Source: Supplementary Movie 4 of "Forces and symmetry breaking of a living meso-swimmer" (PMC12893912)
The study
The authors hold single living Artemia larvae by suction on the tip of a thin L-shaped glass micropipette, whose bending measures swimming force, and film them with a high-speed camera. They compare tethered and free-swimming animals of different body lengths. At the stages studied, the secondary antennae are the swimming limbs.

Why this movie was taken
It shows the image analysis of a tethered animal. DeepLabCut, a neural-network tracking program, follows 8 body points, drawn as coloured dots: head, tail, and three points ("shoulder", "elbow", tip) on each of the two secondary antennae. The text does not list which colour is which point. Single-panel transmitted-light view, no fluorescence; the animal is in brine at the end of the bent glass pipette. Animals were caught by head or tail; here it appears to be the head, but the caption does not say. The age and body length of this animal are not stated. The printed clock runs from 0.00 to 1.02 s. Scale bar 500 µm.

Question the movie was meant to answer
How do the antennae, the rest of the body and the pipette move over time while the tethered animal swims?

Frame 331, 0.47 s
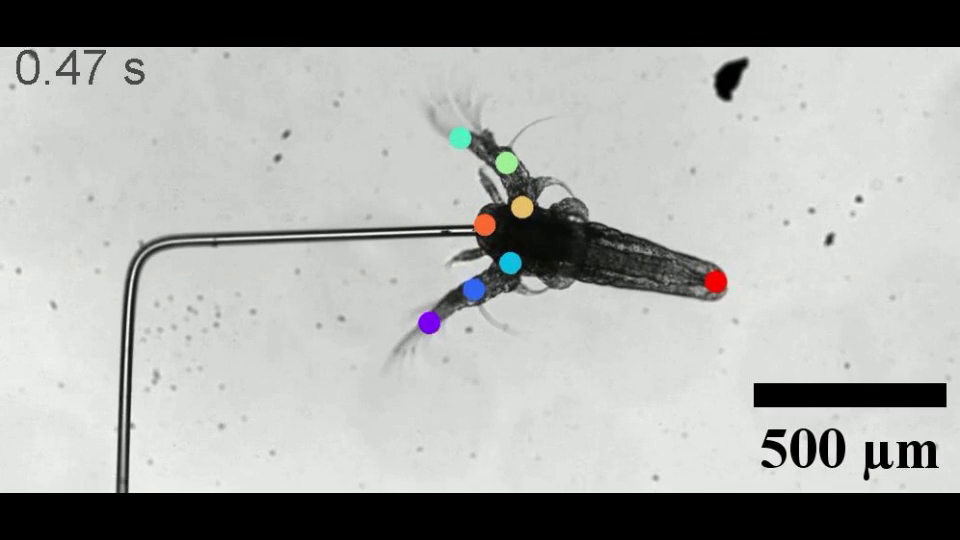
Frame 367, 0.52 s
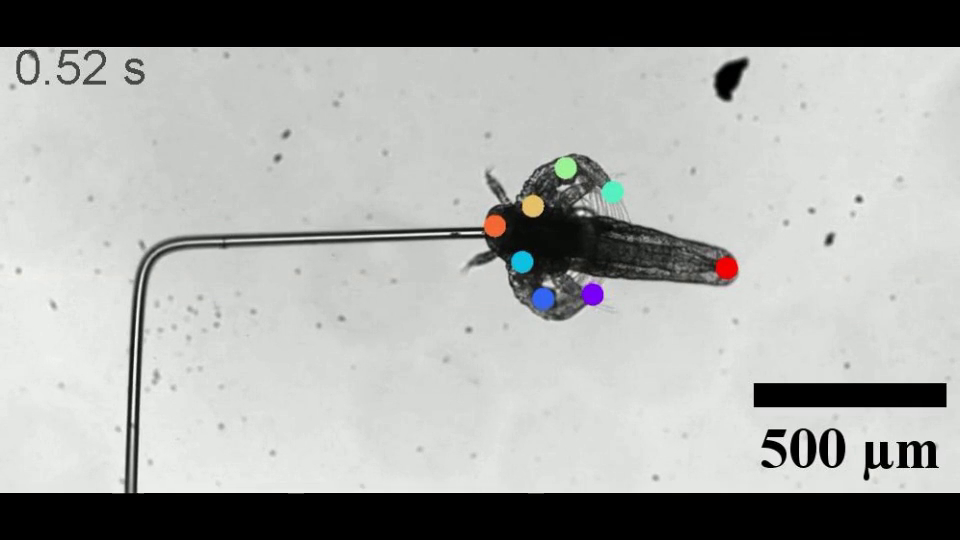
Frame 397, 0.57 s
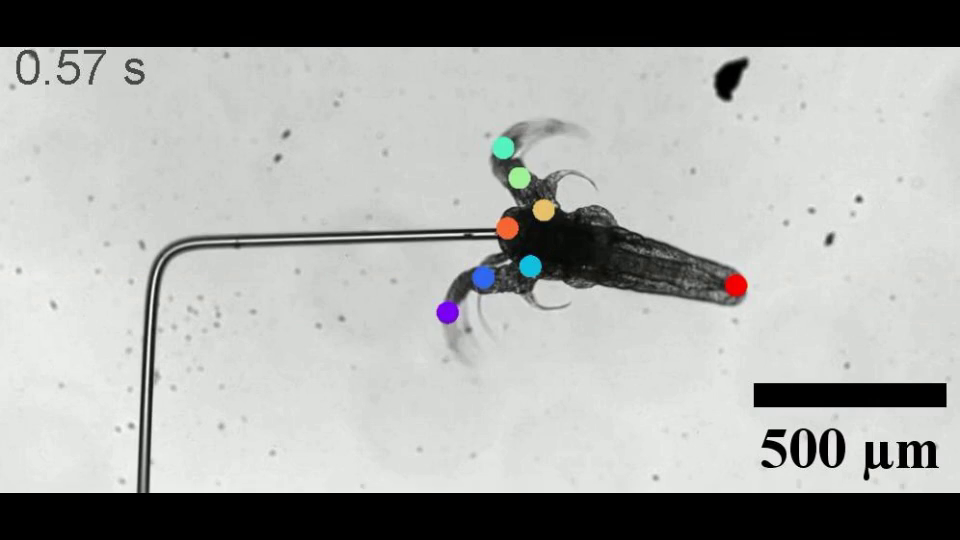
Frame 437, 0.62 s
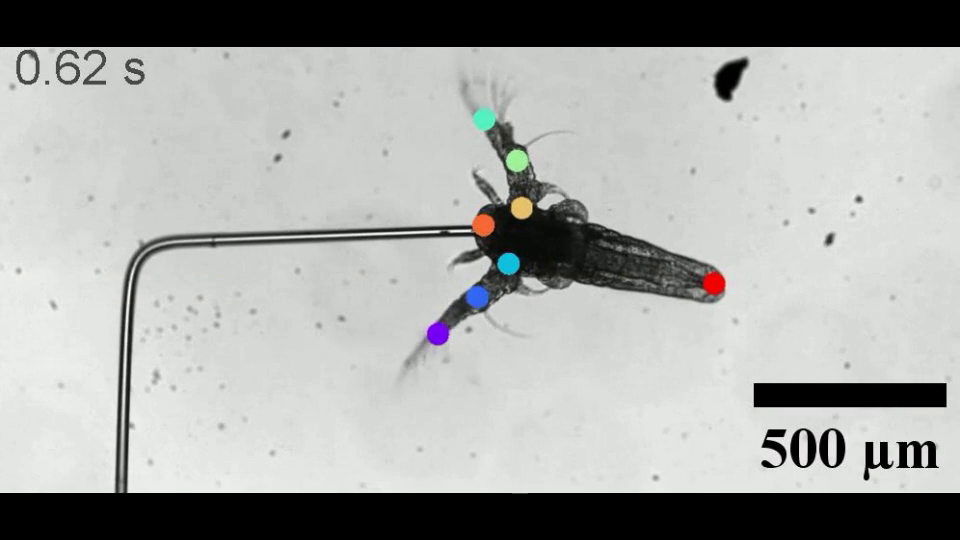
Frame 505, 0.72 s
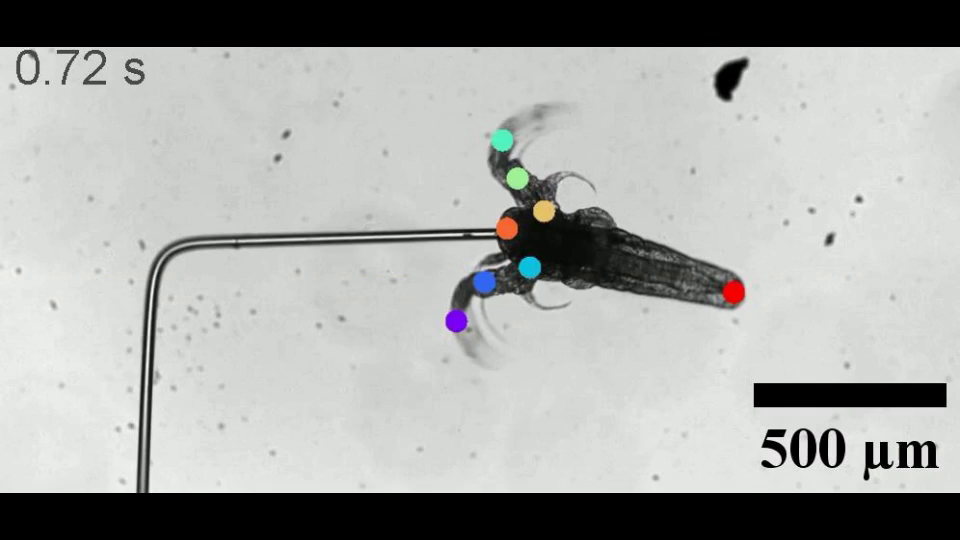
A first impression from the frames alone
Most forward displacement builds before the swimming setae fan open. Seen: when the antennae are partly open (frames 123, 331, 437, 541, 647) the terminal setae still trail forward, yet the head has already advanced about 60 of its 100-110 µm. Near broadside (frame 550) the glass is almost at its forward limit although the fan is only starting to open. Recoil is under way with the fan broadly spread (frames 570, 672). The usual account is that fanned setae make the paddle that gives thrust. Inference: early displacement may come from springback of the glass, drag on the limb shafts, or reaction to the limbs and entrained water accelerating tailward. Reaction to limb deceleration could add to the recoil. If the glass lags the force, peak force would come even earlier relative to the fan.

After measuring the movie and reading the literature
Shrimp's bristle fan is open before the push
In this one tethered brine shrimp larva most of the forward movement does come before the limbs reach broadside, but one bristle fan is visibly spread throughout in all 7 beats, and the other seems to close only briefly, most likely because it is seen edge-on.

What cannot be tested here comes first: one view does not give the fan's area in three dimensions, no setae were trimmed, and this pipette's stiffness is not stated. Cause is therefore inferred.

The first reader saw a tethered Artemia larva carried most of the way forward while its bristles seemed to trail. The movement is real. In 5 of 5 named frames the head has advanced 62-64 µm of 99-107 µm while the antennae are only 34-61° from forward. In 7 of 7 beats half the advance is made 17-26 ms before the forward limit. The undotted glass arm gives the same trace.

The bristles are another matter. The upper antenna's fan stays at least 90° wide through the advance in 7 of 7 beats, and its setae are separately visible. The lower fan is wide, narrows to 10-35°, and widens again in 7 of 7 beats. This narrow phase is what the reader saw. Since it follows a wide phase, a fan turning edge-on is more likely than a fan not yet open, but a brief true closing is not excluded, and the first wide phase is the least clean number.

The authors' side view shows setae fully spread before the power stroke and bundled after it (Supp. Fig. S12). Movie 1 helps less: the lower fan is plainly spread early in only 2 of 7 beats; otherwise both antennae mostly show narrow brushes, which fit either view.

Why the early advance? About a quarter is glass returning from the recovery recoil, if the plateau is rest. Ordinary drag could supply most of the remainder: tip speed peaks 6-11 ms before the forward limit. A drag model without changing fan area reaches R² 0.93 at its best, but only with separate power and recovery coefficients; simpler or softer-glass versions do worse, down to 0.02. Limb inertia looks too small by estimate. The reader was right that soft glass lags: force may lead by 0-16 ms, which for soft glass falls in the lower fan's narrow phase, with the upper fan open.

Movie 5's free swimmer is fastest near broadside in 2 of 2 strokes, so the tether is not needed. Figure 4A,B already reports force rising to a maximum at broadside. Copepod nauplii likewise spread setae in the power stroke (PMC3480368). All fan counts here come from one animal. What remains new is a beat-by-beat fan width and a left-right difference that may be only the view.

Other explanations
1. First reader's reading: advance made before the fan opens. For: lower antenna looks like a brush at -16 to -10 frames in 7 of 7 beats; narrow brushes in most Movie 1 beats. Against: upper fan open in 7 of 7, S12 side view, lower fan wide beforehand. 0.05.
2. Lower fan truly closes briefly in mid-stroke while the upper stays open (asymmetric limbs). For: not excluded by one view. Against: wide again within about 10 frames while still sweeping back; no such step in S12. 0.12.
3. Springback supplies most early advance. For: about 16 µm recoil; in Movie 1, with a true rest level after release, about 16 of 51 µm. Against: about a quarter of the 62-64 µm here. As main cause 0.03; as a part 0.85.
4. Limb and entrained-water inertia. For: tip acceleration about 1.5 m/s². Against: assumed masses give a few nN (limbs) to about 12 nN (water), against about 180 nN spring force at k = 2 nN/µm; an estimate, not a measurement. As main cause 0.04.
5. Glass lag hides an earlier force peak. Reconstructed lead: 16 ms (k = 2), 10-11 ms (k = 4), 3-5 ms (k = 10), 0-1 ms (k = 80). This goes in the reader's favour on timing, and with soft glass the force peak coincides with the lower fan's narrow phase; the upper fan is open then.
6. Tether artefact. Against: Movie 5's free swimmer is fastest with limbs at 116-120° and 63-79° (2 of 2 strokes). 0.03.

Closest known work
PMC12893912 (source, opened): nearest. Same animals and set-up; reports force maximum at broadside (Fig. 4) and setae fanned before the power stroke (S12). Left over here: fan width counted beat by beat in one movie, and the left-right difference in view.
PMC3480368, copepod nauplii (opened, passages): appendages and setae spread like a fan in the power stroke, fan collapsed and setae bent back in recovery; cites the same in Calanus. Same principle, other taxon, free-swimming, no force trace.
PMC7671147, barnacle nauplii (opened, passages): limb angle with body displacement, backward slip in recovery; passages read give no setal timing.
PMC12749290, ripple bugs (abstract only): fans as leaky paddles. Analogous.
Older Artemia rowing work was searched for and not found in the open library.

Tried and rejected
First fan-width measure (10-90% angular range) was contaminated by limb pixels early and noise late; replaced by binned occupancy with limb masked, then checked per beat at three thresholds: upper and lower patterns hold at all three, though absolute widths change by about 30°. At the lowest threshold the lower minimum is 30-70° rather than 10-35°. Drag fits with one coefficient, or with soft glass, mostly fit poorly. Movie 1 was first cited by one beat; counted over all, only 2 of 7 show a plainly wide lower fan early. Movie 5 setae too small to measure. Repeated frames: none in the first 80 kept frames. Not run, not possible here: setae trimming, second view, pipette calibration of this movie.

